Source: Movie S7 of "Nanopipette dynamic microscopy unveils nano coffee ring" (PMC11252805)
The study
The authors pull quartz capillaries into fine, thin-walled nanopipettes, fill them with sample solution, lay them on standard grids and image the liquid inside by transmission electron microscopy. They test whether these can serve as liquid cells for nanoparticles and soft materials.

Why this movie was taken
It is the soft-material test. The sample is 5 µM single-stranded DNA (ssDNA) in heavy water (D2O); there are no cells. The image is greyscale electron contrast, and no fluorescent marker is used. The two panels appear to show the same field: left without annotation, right with red contours that the authors drew around ssDNA. The right panel also prints the elapsed time (s) and the accumulated electron dose (e-/Å2). The dose rate is 8.4 e-/(Å2 s). Each frame is 0.1594 s; the clock runs from 0.00 to 57.07 s. Scale bar 10 nm. The accelerating voltage is probably 200 kV, the paper's standard condition.

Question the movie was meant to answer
What, if anything, happens to the position, shape and appearance of the outlined ssDNA as time passes and electron dose accumulates?

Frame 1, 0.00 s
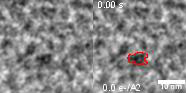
The system is single-stranded DNA in heavy water, held inside a thin-walled quartz nanopipette. Each strand is a chain of sugars, phosphates and bases. With no partner strand to stiffen it, the backbone bends over a nanometre or so, and thermal motion normally keeps refolding the coil while its charged phosphates repel one another. The DNA is unstained, so its contrast must come from scattering slightly more than the liquid and quartz, with phosphorus helping.

The beam also acts on the sample: it splits D2O into radicals and solvated electrons that can break strands and damage bases. Heavy water is generally used because it is thought to slow such damage. The movie therefore probes whether the DNA moves, refolds or degrades as dose builds.

At zero recorded dose, the outlined DNA is a compact, irregular body about 7 by 5 nm, slightly elongated, with its densest material inside the contour. That would suit a collapsed coil or a few associated strands. In another liquid cell, unmodified single strands at the same 5 µM curled into clusters averaging only 1.4 nm (PMC10154300), so association is plausible, although strand lengths may differ. A free coil would diffuse far beyond the field within one 0.16 s exposure, and each displayed frame blends about five of these, so this DNA is probably held or slowed at the quartz wall. Unoutlined patches nearby are almost as dark, so its identity as DNA rests partly on the authors' contour.

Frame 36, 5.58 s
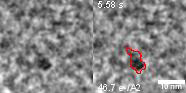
The outlined DNA stays within about 2 nm of its starting place but keeps changing shape, as expected if part of the chain is held at the quartz while other segments loosen and resettle. Its contour goes from compact to branched, broad, then thin and two-lobed, and ends as a body nearly 10 nm long turned roughly across its first long axis. The densest material now sits at one end, with a fainter extension at the other.

A free coil refolds in microseconds or less, so changes lasting seconds probably reflect slow unsticking and re-adhesion, possibly helped by the beam. The contrast weakens around 2 and 3.7 s, then returns, so the DNA has not been steadily lost by 46.7 e-/Å2. In cryo-EM, similar doses already damage fine molecular structure, so hidden strand breaks are possible. Unoutlined patches fluctuate too, so the thin arms are less certain than the dense core.

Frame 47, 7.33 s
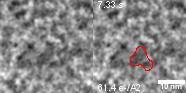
The DNA first draws into two lobes, then seems to loosen and lose its dense core. Until about 6.7 s the core stays dark, compact and 4–5 nm across, while the fainter extension pinches into a second lobe beside it. This could be one chain with two collapsed domains joined by a strand too thin to see, or two associated strands.

The core then fades over about 0.6 s, leaving a broad, roughly triangular outline about 9 nm across whose interior barely differs from the liquid. Because each frame blends about 0.8 s of recording, a sudden release would look like just such a ramp, so the true change may have been much faster. Spreading segments would put less mass along each electron path, and motion during the exposures would blur them further. Partial detachment from the quartz is a likely cause; movement in depth or beam scission with loss of fragments are alternatives. Other patches remain dark, so a general loss of contrast is unlikely, but the present outline is weakly supported. Because earlier fading reversed, 61.4 e-/Å2 cannot yet be called the point of destruction.

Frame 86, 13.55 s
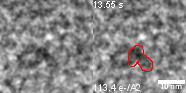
The DNA regains its dense core, so the fading near 7.3 s was not permanent loss, and scission with escape of fragments is now a less likely explanation for it. The core is dark again by 8.3 s, faint in a thin, branched outline at 9.4 s, dark within a broad body at 10.5 s, then weak at 11.5 and 12.4 s. By 13.55 s two lobes about 9–10 nm across overall diverge from a dense junction. In the faint spells the DNA is no darker than the darkest liquid texture, so those outlines are little more than guesses.

The DNA still occupies nearly the same place, which favours a strand, or a few, anchored at the quartz, with looser segments spreading and regathering. An unoutlined dark patch about 9 nm away varies only about as much as the surrounding texture, so its changes cannot be tied to the DNA's; it could be wall texture or a strand held fast. The shapes show no steady trend toward shrinkage or dispersal by 113.4 e-/Å2, although broken bonds and damaged bases would be invisible here.

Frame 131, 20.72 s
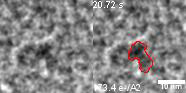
The DNA now keeps one basic form: a dense upper lobe joined to a narrower lower arm, bent between them and about 11–12 nm long. The interval opens with two diverging lobes and passes through a wedge at 14.66 s; from 15.94 s the bent form recurs, and the core never fades as it did near 7.3 s. That suits a chain held at several points on the quartz rather than one. Tighter adsorption could do this, as could beam-induced crosslinking, which would fix the chain while damaging it.

Within this form, density still shifts. The lower arm rivals the upper lobe at 18.33 s, then weakens by 20.72 s as the upper lobe darkens. Loose segments may be sliding between anchored ends, but noise could contribute, and the small side arm at 19.45 s is doubtful.

The area of clearly dark material has grown from about 8–9 nm2 earlier to about 14 nm2, while the liquid's contrast is unchanged. Slower or more gathered segments would blur less within each 0.8 s blend, so this fits firmer holding. At 173.4 e-/Å2, the DNA shows no visible shrinkage or dispersal.

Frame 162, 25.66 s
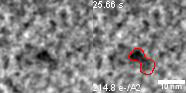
The DNA keeps its two-lobed form, about 11–12 nm long, but its lobes become more distinct. Between 20.72 and 21.52 s the junction narrows almost to a pinch, and by 22.32 s the upper lobe is a compact dark body 4–5 nm across. It later broadens again before ending small and very dark, so this compaction is not a steady trend. One chain with two collapsed domains and a thin linker would fit, as would two strands in contact; the dark neck at 25.66 s suggests the lobes are still connected.

The lower lobe is less secure. It holds some density until about 24 s, but at 24.87 s its far half is no darker than the liquid, and only the part near the neck is dark at 25.66 s. Its segments may be loose and spread, which weakens the earlier case for several firm anchors. At 214.8 e-/Å2 the core is about a third darker than at the start, so dense material has been gathered or held more steadily, though its chemistry may not be intact.

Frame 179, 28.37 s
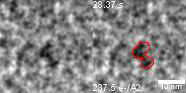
The DNA gathers into two compact domains whose link fades and then returns. The lower lobe, mostly faint at 25.66 s, darkens by 26.62 s, so its earlier paleness was not lasting loss; loose segments probably drew back toward the neck. At 27.10 s two dark bodies sit about 4–5 nm apart with paler liquid between them, and the authors outline them separately. The contours touch again by 27.42 s, some density bridges the lobes at 27.89 s, and one outline encloses both at 28.37 s.

A linker of single-strand thickness could drop below the noise without breaking, so one chain with two collapsed domains still fits. Two adsorbed strands in contact, or a cut chain whose halves remain stuck to the quartz, fit equally well. The upper domain meanwhile lengthens away from the junction, probably by resettling, though its pale side bulge is doubtful. At 237.5 e-/Å2, neither domain has dispersed.

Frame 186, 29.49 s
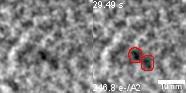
The DNA loses its extended upper arm and settles into two compact domains. The arm that had lengthened away from the junction narrows by 28.69 s and is gone by 29.01 s, while the upper core stays in place as a dark body 4–5 nm across. The segments may have unstuck from the quartz and been drawn into the core, or spread too thinly to detect. Beam scission could also have released them, and because the surrounding texture changes at the same time, the arm may have been partly noise.

The lower domain is paler but holds its position, with centres still about 5 nm apart. The contours meet only at a corner, though faint density lies between the domains, so a thin linker remains possible and one chain cannot be told from two. Each frame blends about 0.8 s, so the likeness from 29.01 to 29.49 s partly reflects shared exposures. The better sign of separate attachment points is that both cores lie within about 1 nm of their places near 27 s. At 246.8 e-/Å2, both domains persist.

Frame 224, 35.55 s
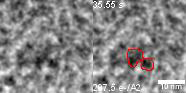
The DNA keeps its two-domain form for six more seconds, then density leaves the upper core and gathers at a new spot beside it. The link comes and goes in the outlines: the authors draw the domains as one body between about 31.6 and 33.5 s and as two touching bodies before and after. The density between them varies less than the outlines do, which suits a thin linker near the detection limit, although two strands in contact remain possible.

Through 34.59 s the upper core stays dark while its edges change. A thin arm outlined at 31.56 s is gone a second later and is barely darker than the liquid, so it is doubtful. By 35.55 s most of the upper domain has paled, and its darkest material lies about 3 nm away, level with the lower domain and some 5 nm from it. The lower domain is compact and about as dark. Upper segments probably unstuck and regathered on another patch of quartz on the side away from the junction. Unoutlined patches are only somewhat paler, so noise could contribute to the exact shape. At 297.5 e-/Å2, no lasting dispersal is visible.

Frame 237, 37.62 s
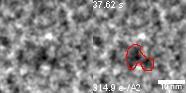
The DNA reverses its recent thinning: its upper domain first shrinks, then spreads into a three-armed body and ends with a dense core again. At 36.18 s this domain is a pale, thin, branched remnant while the lower domain stays dark. By 36.66 s one outline arches over both, and from 36.98 s density bridges them. The darkest material lies where the arms meet at 37.30 s, and the arms then draw back into a broad upper lobe and a small lower one.

The recovery makes lasting emptying of the upper site less likely. Loose segments probably spread and regathered between points held on the quartz. One arm ends at the spot that darkened near 35.5 s, and that spot stays dark throughout, longer than the 0.8 s blended into each frame, so it is probably a real third contact rather than a flicker. The bridge again suits a linked chain, but two overlapping strands would look similar. The upper arm is shorter-lived and less certain. At 314.9 e-/Å2, the DNA can still regain density, although its bonds may be damaged.

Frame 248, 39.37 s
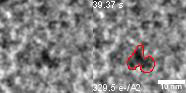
The DNA redistributes from a broad upper lobe with a small lower one into three short lobes meeting at a dense junction. By 38.26 s the upper lobe has narrowed to an arm 2–3 nm wide, while density gathers in a foot on the side away from the older lower domain. This layout then lasts through 39.37 s, about 10 nm across. Loose segments probably drew in between contacts on the quartz. The foot marks the same place where density gathered near 35.5 s, and it has stayed dark for about 4 s, which supports a third contact.

The older lower domain pales by 39.05 s, then partly darkens, while the junction stays dark. Density above the cleft keeps joining the lobes, which suits a linked chain, though overlapping strands remain possible. The foot outlasts the 0.8 s blended into each frame several times over, so a single noise feature is an unlikely source; for now the DNA has three gathering places rather than two. The upper arm's tip is pale and doubtful. At 329.5 e-/Å2, the DNA has rearranged without visibly dispersing.

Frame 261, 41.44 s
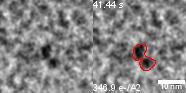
The DNA gives up its three-lobed form and returns to two compact domains. At 39.69 s it broadens around a dense diagonal band, but by 40.01 s the upper arm is gone, the foot is thin and pale, and the lower domain is darkest. By 40.49 s the foot no longer stands apart from the upper domain, and by about 41 s its place is no darker than the liquid. The upper core meanwhile darkens and shifts about 2 nm away from the junction by 41.44 s. Loose segments probably let go of the foot's contact, held for about 5 s, and regathered around the upper attachment. The third contact was therefore real enough to last but reversible.

The centres again lie about 5 nm apart, as near 29 s, which favours two longer-lasting attachment sites. The neck pales and the outlines barely touch, leaving a thin linker or two strands possible. At 346.9 e-/Å2, the outlined area is smaller but both cores are dark, so this looks more like compaction than loss, although shed fragments could go undetected.

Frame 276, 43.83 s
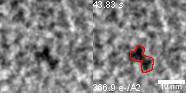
The DNA keeps its two domains, and the neck between them strengthens. The upper domain narrows by 41.76 s, and both domains pale slightly until 42.72 s, when the outlines look patchy. The upper core loses only about a sixth of its darkness, and the surrounding liquid's texture weakens by a similar fraction, so most of this fading is probably focus or noise rather than spreading segments. Both cores stay well above the liquid throughout.

From 43.04 s the upper core darkens again, and density runs continuously into the lower domain through 43.83 s. The centres remain about 5 nm apart, which again favours two lasting attachment sites. The bridge suits extra segments drawn along a linker, but two overlapping strands or cut pieces in contact still fit.

A short side arm appears on the upper domain at 43.83 s, on the side away from the lower one. It lies 2–3 nm from the foot of 35–40 s, so it is not that contact returning; it may be a different brief contact or noise. At 366.9 e-/Å2, the DNA shows no lasting dispersal.

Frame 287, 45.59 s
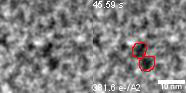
The DNA keeps its two domains while density shifts between them, the link thins and the upper core moves. The lower domain pales first: by 44.47 s only the part near the neck is clearly dark, while the upper core stays dense. By 44.95 s the lower domain has darkened again as the upper one weakens. Segments may have slid through a linker, but each lobe loosening and regathering on its own would look the same.

At 45.27 s the upper domain stretches into a slanted band ending in a short side arm. By 45.59 s the arm is gone and both domains are compact, 5–6 nm apart. The upper core now lies about 2 nm farther from the neck, whereas the lower core has not moved. Upper segments have probably let go of their old contact and begun to settle on a neighbouring one, while the lower contact holds. The neck has paled again, so its earlier continuity was no firm sign of an unbroken chain.

An unoutlined spot about 13 nm away becomes as dark as the DNA near 44.95 s, then fades, so single-frame density changes deserve caution. At 381.6 e-/Å2, neither domain has dispersed.

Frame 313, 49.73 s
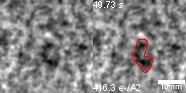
The DNA holds its two compact domains for nearly three seconds, then the upper one opens into an arc running down to the lower one. Through 48.30 s the centres stay about 5–6 nm apart while the neck changes: pale at 46.23 s, dense at 47.02 s, weak again by 48.30 s, when the upper core is very dark. The upper core moves about 2 nm farther out by 46.23 s and partly back by 48.30 s, while the lower core stays put, so the upper contact is the looser one.

By 49.10 s that core has thinned to a curved band, and by 49.73 s paler liquid lies where it was densest. One dense spot in the arc lies near the upper core's old place before 45 s, another near its newer, more distant place, and the darkest material is in the lower domain. The upper segments probably uncoiled and stretched across both upper contacts. This continuity favours a linked chain, though overlapping strands would also fit; at 2–3 nm, the band is too blurred or thick to be read as one strand.

A different unoutlined spot about 13 nm away is about as dark as the arc, so fine details are uncertain. At 416.3 e-/Å2, the DNA looks rearranged rather than dispersed, though beam scission could have loosened the core.

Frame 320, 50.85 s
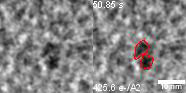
The DNA closes its arc and returns to two compact domains. Through 50.37 s the upper segments keep a curved band, 2–3 nm wide, running down to a dense lower domain. By 50.53 s the band pinches where it joins that domain. The paler liquid inside the curve then partly fills, and by 50.85 s the upper domain is a broad slanted body about 7 by 5 nm. The lower domain stays darkest throughout.

The spread segments probably let go of the nearer upper contact, whose density fades, and regathered at the farther one. The centres now lie about 6 nm apart, and the upper core sits about 3 nm from where it was near 42–44 s, so the lower site holds but the upper one has been exchanged. This recovery weakens permanent loosening of the core by scission as the cause of the arc. The unoutlined spot 13 nm away fades at much the same time as the arc closes, so part of the arc's detail could be a passing contrast change. The outlines now meet only at a corner, leaving one chain or two unresolved. At 425.6 e-/Å2, neither domain has dispersed.

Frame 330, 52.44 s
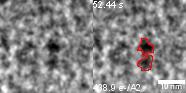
The DNA is outlined as two separate domains for about a second, then as touching ones again, as the denser end switches. By 51.17 s the slanted upper body has rounded up, and from then until 52.12 s the authors draw two outlines with a gap. The centres stay about 6 nm apart, as at 50.85 s, while the upper core drifts about 1 nm sideways. The upper segments probably drew in around their new quartz contact.

Grey density lies in the gap through most of this time and is no weaker than when the outlines touch at 50.85 and 52.44 s. The separation is therefore more a matter of outline than of a seen break, and the renewed contact does not prove a link either. A thin linker, two strands or a cut chain remain possible.

The lower domain, darkest at first, pales from its far side, while the upper one ends very dark with small projections. Segments could have crossed a linker, but each domain spreading or compacting independently would look the same; the projections are too small to trust. At 438.9 e-/Å2, both domains persist.

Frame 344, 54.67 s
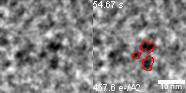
The DNA's two main domains part, rejoin briefly and part again, while a small third body appears beside the upper one. The main cores stay put, about 6 nm apart. The upper domain is broad and very dark at 52.76 s, and around 52.9 s the density between the domains falls almost to the level of the liquid, the clearest gap so far. The upper domain then contracts, leaving a short side arm at 53.24 s. At 53.72 s a dark neck and one outline join the two main domains, while a pale lobe lies beside the upper core. By 53.88 s the authors outline three separate bodies. The third lies about 2–3 nm lower by 54.36 s, between the levels of the two domains and near the upper core's place before 45 s, and is a compact spot about 3 nm wide at 54.67 s.

A loop that unstuck and resettled on an old quartz contact could look like this if its linker is too thin to detect. Beam scission releasing an adsorbed fragment fits too, but separation alone does not prove a cut. The unoutlined neighbouring patch, 8–9 nm from the third body, is slightly darker than it, so the third body could also be noise or another strand. At 457.6 e-/Å2, both main domains persist.

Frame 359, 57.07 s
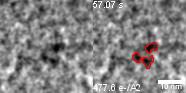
The DNA ends the movie as three small bodies, and the third now joins the lower domain instead of the upper. It persists for the whole 2.4 s, stretching, paling at 56.27 s, then darkening to touch the lower domain at 57.07 s, with grey density between them. The neighbouring unoutlined patch fades meanwhile, so a shared contrast change is unlikely, though another strand remains possible. Its origin in the upper domain, which I favoured earlier, is now less certain.

The two main domains share one outline at 55.47 s, through a neck only a little darker than the gaps before and after, so this contact is weakly supported. Linked loops held at several quartz sites would fit, but cut fragments stuck side by side would also fit.

Over 57 s the DNA has stayed near its starting place, going from one outlined body to three, with many reversals. It has also become darker: its clearly dark area has grown from about 8 to about 21 nm2 while the liquid's contrast barely changed. Tighter gathering, slower motion or beam crosslinking could do this. At 477.6 e-/Å2 it has not dispersed; scission may have contributed to the splitting, but contrast alone cannot show whether the chain is intact.

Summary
Single-stranded DNA is a flexible, charged chain that thermal motion normally refolds in microseconds or less. Here it stayed within a few nanometres of its starting place for 57 s, so it was probably stuck to the quartz at several points while looser segments let go and regathered. The DNA began as one compact body of about 7 by 5 nm. It faded near 7.3 s, regained its dense core by 8.3 s, and stretched into a bent, 11–12 nm form by 20.7 s. Two domains followed, clear at 25.66 s and outlined separately at 27.10 s. A third gathering place lasted from about 35 to 40 s. From about 45 s the upper core moved away in steps, passing through an arc at 49.73 s, while the lower core held. A third body was outlined from 53.88 s, and three remained at 57.07 s. The DNA also grew darker as dose built. The beam makes radicals that can cut or crosslink DNA, so some changes may be damage. One chain, several strands and cut fragments remain possible.

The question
The movie answers this partly. The background drifts by less than 1 nm, so the movements of a few nanometres belong to the DNA. Its shape changes often and reversibly: compact at 0.00 s, two-lobed at 25.66 s, broad with a small lobe at 37.62 s, arc-shaped at 49.73 s and three bodies at 57.07 s. Its appearance shows one lasting trend: the deepest darkness rises by about 40%, and the clearly dark area grows from about 8 to 21 nm2, while the liquid's contrast barely changes. So the DNA looks gathered, not dispersed, at 477.6 e-/Å2. Dose, time and ordinary settling rise together and there is no low-dose control, so the cause is open, as is chemical intactness. Each frame blends about 0.8 s, so faster motions are hidden, and similarly textured liquid makes fine contours partly the authors' judgement.

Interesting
1. The DNA may hop among a few quartz contacts. The final third body lies about 1 nm from where the upper core was at 25.66 s, while the final upper body is 5–6 nm from that place; the lower site moves by less than 1 nm after about 26 s. Confidence is moderate. Test by tracking density against fixed wall markers, with DNA-repelling coatings and varied salt.

2. The DNA darkens with dose. Beam crosslinking could tighten it, since radicals in liquid water favoured crosslinking of other polymers (PMC11681318); slower motion, more strands arriving or local thinning of the liquid could also do it. Confidence in crosslinking is low. Test by pausing the beam, changing dose rate and adding radical scavengers.

3. The three separate bodies appear only late, after the gap between the main domains becomes nearly liquid-like around 52.9 s, though a neck returns at 53.72 s. Beam scission could be responsible, but loops on old contacts fit too. Confidence is low. Test with strands of known length carrying a gold label at each end, and blinded contours on DNA-free D2O.

